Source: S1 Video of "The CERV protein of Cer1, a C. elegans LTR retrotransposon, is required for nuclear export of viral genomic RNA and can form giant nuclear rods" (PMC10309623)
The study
The authors examine the proteins and genomic RNA of Cer1, a retrovirus-like element expressed in the germ cells of adult C. elegans hermaphrodites, using immunostaining, RNA FISH, mutants, electron microscopy and some live imaging. Worms are normally grown at 15°C. Cer1 GAG protein forms virus-like particles in the gonad, where germ cells surround a shared core of cytoplasm.

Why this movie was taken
It is the live-imaging part of the description of GAG particles. It shows a live, dissected gonad of strain JJ2506, in which GFP is inserted in the Cer1 Protease region (after Q1031); the tagged protein is incorporated into GAG particles, so green reports the particles. Labels in the first frame mark the pachytene region (upper left) and the diplotene/diakinesis region (towards lower right), successive stages of meiosis. A white box marks an area enlarged in the lower-left inset, where a nucleus is labelled. Elapsed time is 10 min; frame interval and scale are not given.

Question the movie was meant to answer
Where are GAG particles in the living gonad, and how do they behave over time in its different regions?

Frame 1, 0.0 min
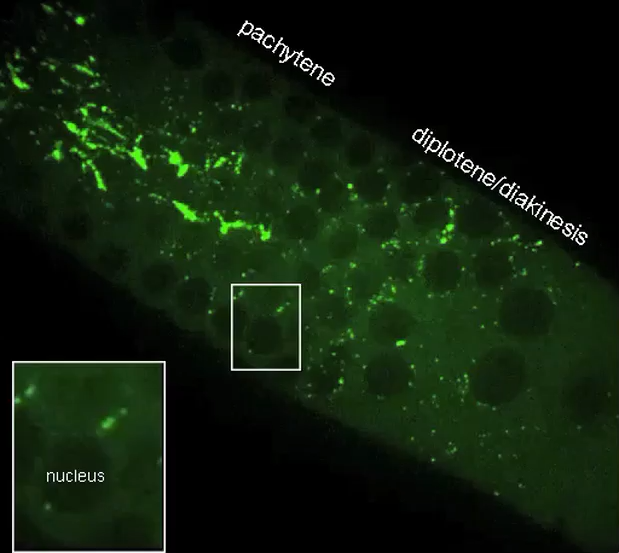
The gonad arm of an adult *C. elegans* hermaphrodite is a syncytium: germ cells are partly enclosed by membrane but open onto a shared core of cytoplasm, the rachis, which carries material toward growing oocytes. These germ cells also express Cer1, whose GAG protein assembles into virus-like particles. GFP within the Protease region is packaged with GAG, so bright foci report particles or particle clusters; a single particle is probably below the resolution limit. The diffuse cytoplasmic signal could be unassembled tagged protein, out-of-focus particles or autofluorescence.

At the start, particles are distributed differently along the meiotic sequence. In the pachytene region they are concentrated in thick, elongated aggregates and strings lying mostly in the interior, between the peripheral rows of nuclei, as expected for the rachis. In diplotene/diakinesis, where nuclei are larger as oocytes grow, particles are mostly small, scattered foci in the cytoplasm between nuclei, with a few short chains. Nuclei appear as dark, signal-poor discs, and the inset shows foci near one.

The linear pachytene arrays suggest particles held along a scaffold. In earlier work on immunostained gonads, pachytene particles sat in the core on unusually stable microtubules, and as cells left pachytene they moved to nuclei in a way that needed labile microtubules (PMC3315495). No microtubules are labelled here. The recording can test whether particles stay anchored, travel directionally or drift with the cytoplasm, and whether this differs between regions.

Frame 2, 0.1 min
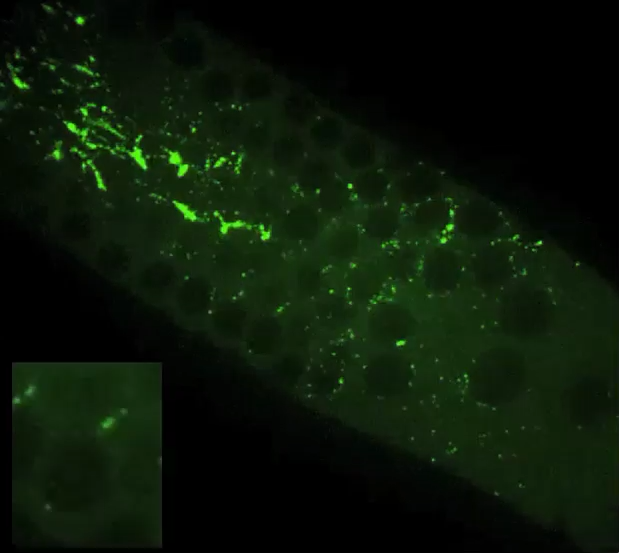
The Cer1 particles have had no chance to move yet, because this is the opening exposure shown again without its labels. The thick pachytene aggregates in the rachis, the chain between neighbouring diplotene/diakinesis nuclei and even the smallest scattered foci around it match the opening image one for one, as do the foci beside the enlarged nucleus.

The stillness therefore says nothing about whether particles are anchored, clustered or free to diffuse. Foci and diffuse cytoplasmic signal dim together, by up to about a fifth, as the labels go; that is a display change, not loss of tagged protein or release of particles. What the image does fix is the starting pattern against which later movement can be judged: cohesive bundles in the pachytene core, small separate foci between the larger nuclei.

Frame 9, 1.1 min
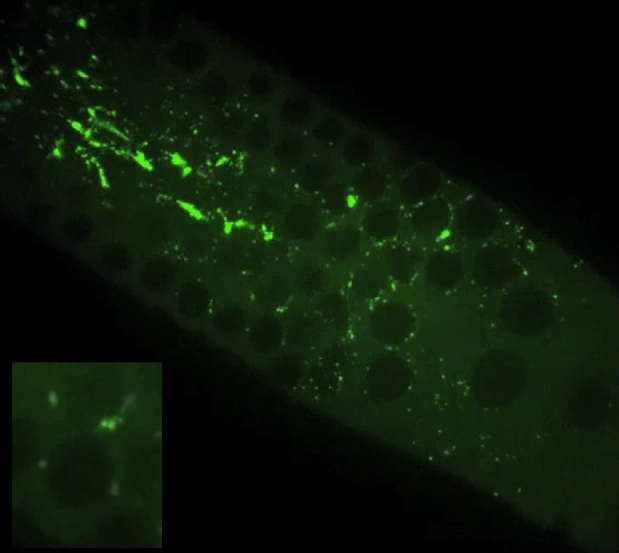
Cer1 particles behave differently in the two regions. In pachytene, the large rachis aggregates keep their shapes and neighbours, with only slight shared shifts and small changes at their edges, so they are probably crosslinked or held on a scaffold. In diplotene/diakinesis, particles are redistributing around nuclei that barely move. A chain between two nuclei has become a compact cluster with a faint curved trail along one nuclear edge, a second cluster has enlarged beside another nucleus, and a bright focus between two larger nuclei has left its place. Foci beside the enlarged nucleus have also rearranged, one into a streak.

Because neighbouring foci change in different ways, bulk cytoplasmic flow alone is a poor explanation. Transport along microtubules could gather particles near nuclei. However, the outlines of many nuclei in both regions sharpen over the same minute, so a small shift of the focal plane probably accounts for part of the change, including foci that appear or vanish. The rearrangement also comes in only two updates, too coarse to trace paths.

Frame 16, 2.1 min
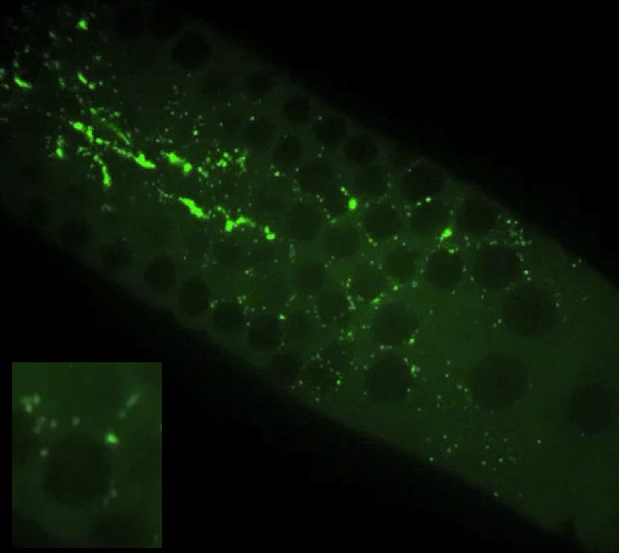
Cer1 particles in diplotene/diakinesis keep redistributing, and more of them now trace nuclear margins. Beside the enlarged nucleus, a paired focus becomes a single bright one at the nuclear edge, several foci appear along the opposite shoulder, and the lower streak fades. The two compact clusters seen earlier stay put while their surroundings change: one gains a short tail, and the other loses the curved trail leading to it as foci appear farther around the same nucleus. Clusters may therefore be lasting collection sites with mobile particles around them. Perinuclear microtubules could guide this, but so could confinement in narrow cytoplasm between nuclei and membranes.

In pachytene, the thick rachis aggregates persist, but a looser streak at their oocyte-facing end resolves into separate foci. This suggests weaker cohesion there than in the dense bundles, although tilting out of focus is possible. The pattern updates only twice in this interval, so paths, speeds and direction remain unresolved.

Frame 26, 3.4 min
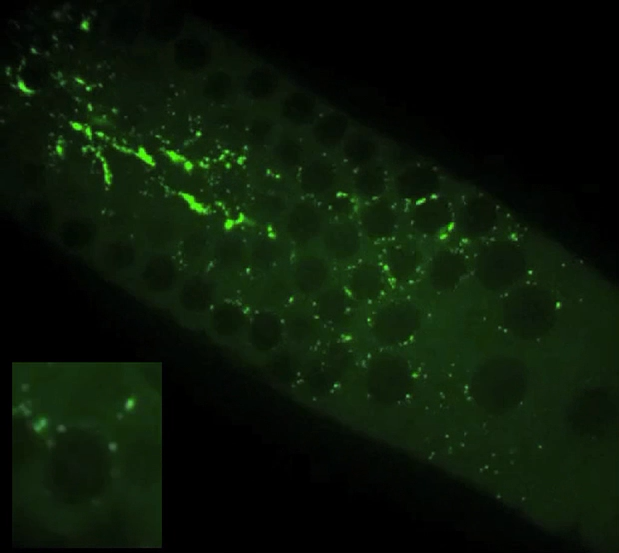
Cer1 clusters in diplotene/diakinesis prove reversible. The compact cluster between two smaller nuclei gives way within a single image update to small foci around the same spot, and by the end a short chain borders the nucleus there. This weakens my earlier suggestion that both clusters were lasting collection sites. The other cluster persists but finishes as an elongated, two-part body. Nearby, foci increasingly outline nuclei as beaded arcs, and the bright focus at the enlarged nucleus's edge fades while foci gather on its opposite shoulder. Particles are probably held together loosely and redistributed by local forces, perhaps motors on perinuclear microtubules, though movement out of focus could exaggerate the losses.

In pachytene, the thick rachis bundles keep their order, so their cohesion or anchoring outlasts these rearrangements, but the chain nearest the oocytes begins to come apart. Its arm toward the outermost block blurs into haze by 3.4 min, and that block loses over a third of its signal. A faint, diffuse band beside the bundles at the other end also fades. Blurring before loss points to particles leaving the focal plane more than to disassembly. No consistent flow toward the oocytes is evident.

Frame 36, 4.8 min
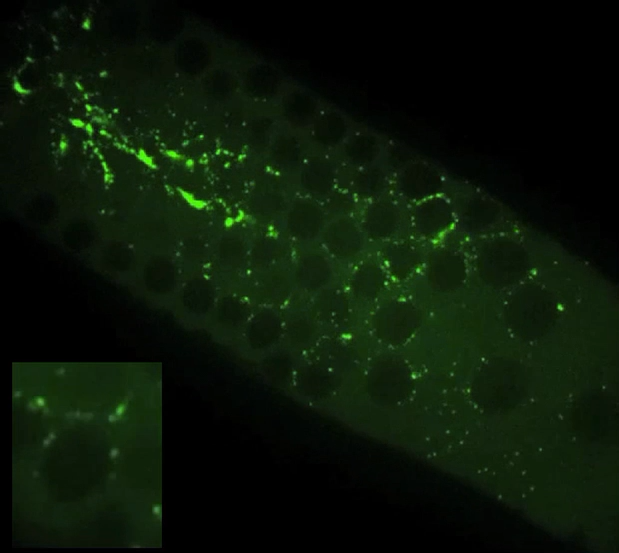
Cer1 particles in diplotene/diakinesis spread further along nuclear margins, and the remaining compact cluster I described also loosens. Its two-part body breaks into neighbouring foci, then draws out along the nuclear edge, while foci on the opposite side of that nucleus lengthen into a curved chain, so particles now outline much of its margin. Small, fairly evenly spaced foci surround a larger nucleus nearby, and a nearly straight row forms beside another and lasts through several updates. In the enlarged view, a faint short row bridges the nuclear shoulders. Curved and straight rows fit particles lined up on perinuclear microtubules, but membrane boundaries could produce similar lines, and a shifting focal plane may expose more of each ring.

Pachytene rachis bundles keep their order, though one side branch becomes more beaded and another bundle thins, suggesting they are assemblies of smaller units. The diffuse band beside them sharpens into foci, supporting my earlier reading that it had left focus rather than disassembled.

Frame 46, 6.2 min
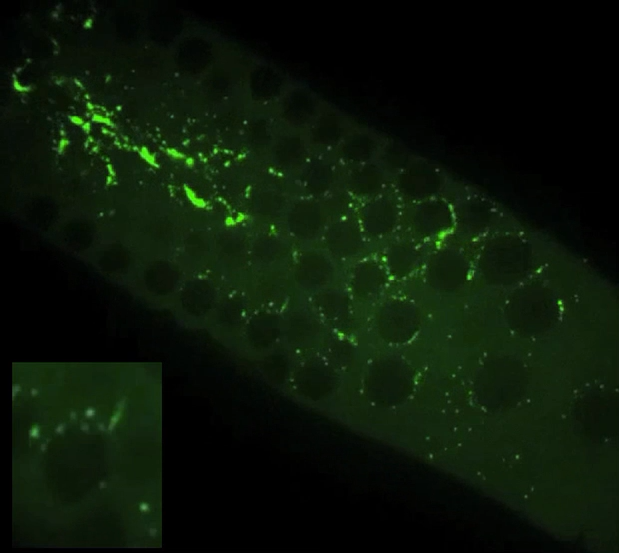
Cer1 particles in diplotene/diakinesis continue to rearrange along nuclear margins, and some scattered foci now consolidate into lines. Around the nucleus whose compact cluster had loosened, the chain over one shoulder gives way to a continuous arc along the adjacent side, ending in a denser cluster, so loosening there was also reversible. A single focus beside a large oocyte nucleus becomes a short row along its edge, while another compact cluster spreads into an oblique chain. At the enlarged nucleus, foci form an arc over one end, but a persistent streak points away from the nuclear edge. That orientation fits a linear track, probably a microtubule, better than simple confinement against the nucleus, though a membrane partition could do the same.

In the pachytene rachis, the blurred band sharpens within one update into a thick aggregate that then persists. Such abrupt appearance favours entry into focus over new assembly. Neighbouring bundles keep their order, although one becomes shorter and thicker as its side foci separate.

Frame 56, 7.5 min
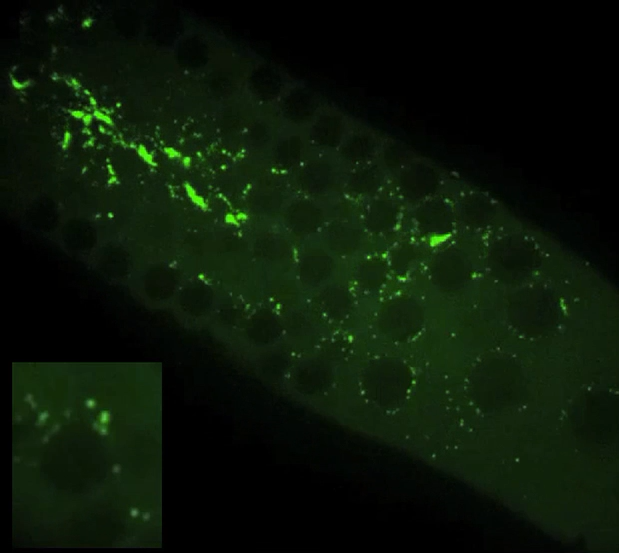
Cer1 particles in diplotene/diakinesis gather again at a site that had loosened. The continuous arc along one nucleus thins and becomes beaded over successive updates, while the cluster at its end lengthens and then becomes a dense wedge between two nuclei. Particles may be drawn along the nuclear margin into a shared focus, for instance by motors on microtubules. The arc cannot be the only source, because the wedge gains nearly three times the signal the arc loses; other particles must arrive or come into focus. Gathering is local: an oblique cluster elsewhere disperses, other chains break into foci, and foci line more of another nucleus's margin.

At the enlarged nucleus, the outward-pointing streak persists through most of the interval, then gives way in one update to compact foci at the nuclear shoulder. Particles may have slid inward or their track may have turned or been lost. That last update changes both regions unusually strongly, so a small focal step or a longer pause between exposures may have made it look abrupt.

Most pachytene rachis bundles keep their order, but the outermost block of the chain nearest the oocytes, already faint, disappears by 7.1 min. The regional contrast otherwise holds.

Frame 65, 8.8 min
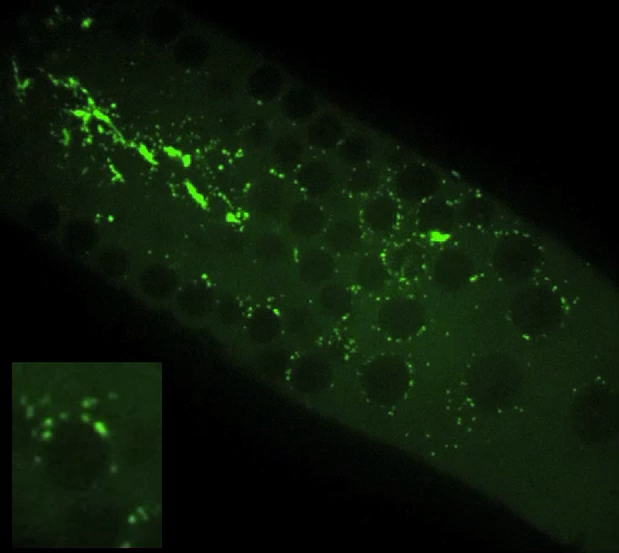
Cer1 particles in diplotene/diakinesis spread into beaded arcs around more nuclei, while the dense wedge formed earlier between two nuclei stays in place and ends as a more compact block. Collection and spreading thus occur side by side rather than as one coordinated wave. Foci now outline two neighbouring smaller nuclei and the outer margin of another, and at the enlarged nucleus they step from a loose group into an arc over its top. These local rearrangements fit short movements along perinuclear microtubules, but a slight change of focal plane could expose several rings at once.

In the pachytene rachis, a thin strand joins two thick bundles that a beaded gap had separated. It appears by 7.9 min and persists, so it is not flicker. Particles may have aligned along a common track, or an existing link may have come into focus. A crescent at the far end opens into a thinner, hooked strand. The bundles still keep their order, but their edges and connections are more changeable than their cores.

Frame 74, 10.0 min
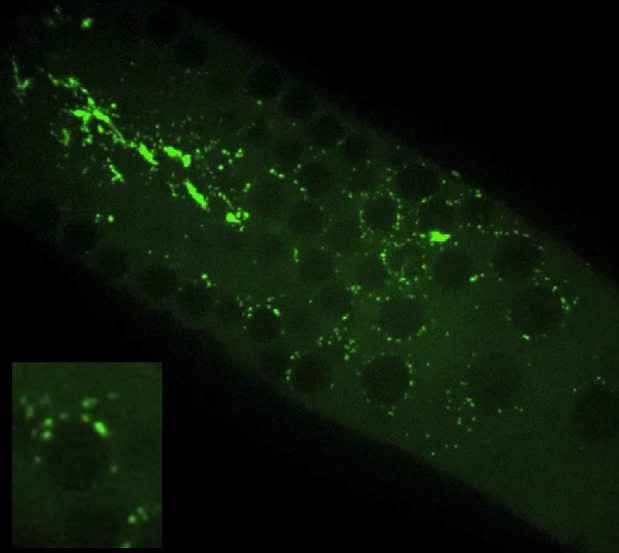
Cer1 particles show no detectable rearrangement in either region from 8.8 min to the end. Even the smallest scattered foci in diplotene/diakinesis, the beaded perinuclear arcs, the compact block between two nuclei and the foci over the enlarged nucleus keep their exact arrangement. Because these populations had been changing from update to update, a simultaneous halt throughout the gonad is unlikely. The last image was probably held, as at the start, so this is not evidence that particles became anchored or that transport stopped.

The final arrangement still preserves the regional contrast: thick, cohesive bundles in the pachytene rachis, and mostly small foci around nuclei in diplotene/diakinesis. The earlier changes support local mobility in the later region, with reversible gathering and spreading but no net flow toward oocytes. Microtubule-based transport remains a plausible explanation: in earlier work, nocodazole sharply reduced particles in late-pachytene/diplotene germ cells but left the mid-pachytene lines in place (PMC3315495). Whether microtubules drive the movements seen here would need them labelled or disrupted during live imaging, with faster sampling to resolve particle paths.

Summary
The *C. elegans* gonad is a syncytium whose germ cells open onto a shared rachis. Cer1 particles, reported by GFP in the Protease region, behave differently along it. In pachytene, thick linear bundles occupy the interior, probably the rachis. Most kept their order throughout. They shifted by only about half a nuclear diameter, across the gonad rather than toward the oocytes, and nearby nuclei shifted with them. Their edges and connections changed: the chain nearest the oocytes blurred and lost its outermost block by 7.1 min, while an aggregate at the other end sharpened into view from 5.2 min.

In diplotene/diakinesis, small foci rearranged repeatedly around nuclei that drifted by no more than about half their diameter. A compact cluster formed between two nuclei by 1.1 min, loosened and spread along a nuclear edge by 4.8 min, and gathered into a dense wedge by 7.5 min, ending with about twice its early signal. Another cluster dispersed by 3.4 min. Around nine followed nuclei, foci occupied about a third of the margin at the start and about half by the end. The still stretches at the start and after 8.8 min are held images. Cohesion or anchoring could stabilise the bundles, while microtubule motors could move the foci; neither was labelled or tested here. In earlier work, pachytene particles lay on stable microtubules, and their move to nuclei after pachytene required labile ones (PMC3315495).

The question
The movie answers where particles are fairly clearly, and how they behave only partly. At 0.0 min, pachytene particles are mainly in thick interior bundles, whereas diplotene/diakinesis particles are mostly small foci in cytoplasm between nuclei. The 1.1, 4.8 and 7.5 min frames show persistent bundles in pachytene but local gathering, spreading and perinuclear alignment in the later region; the 10.0 min frame retains this contrast. No net flow toward oocytes was evident. Flow in the gonad core can carry beads nearly half the gonad's length in 25–30 min, though it bypasses late-pachytene/diplotene germ cells (PMC3315495). The bundles are therefore either held against it or flow was weak in this dissected gonad. Individual paths, speeds and direction remain unresolved: there are only about 20 distinct images, roughly half a minute apart, and small focal shifts, clearest in the first minute, mimic some movement. One dissected gonad cannot show how general this is or what moves the particles.

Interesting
1. Foci outline more of the nuclear margin at 10.0 than at 0.0 min, without a lasting loss of scattered foci from the oocyte-end cytoplasm. More foci are visible altogether, so recruitment to nuclei and a change of focus are both possible. Fairly sure of the pattern, unsure of the cause. Test with fast z-stacks, a nuclear envelope marker and imaging in intact worms.

2. A cluster loosens and regathers at nearly the same site between two nuclei. The site may be a local focus of labile microtubules, as proposed near oogonial nuclei in earlier work (PMC3315495), or a pocket of confined cytoplasm. Fairly sure of the reversibility, unsure of the mechanism. Test with labelled microtubules and membranes, acute microtubule depolymerisation during imaging, and photoconverted particles. Dynein would have to be removed acutely, because dynein mutants already contain few particles.

3. The pachytene chain nearest the oocytes loses its outer parts while bundle cores persist. Bundles may be modular, shedding particles where stable microtubules end. Low confidence, because the lost parts blurred first while material at the other end came into focus, as a slow tilt would produce. Test with volumetric imaging, photoconversion of bundle ends to follow shed particles, and correlative electron microscopy.

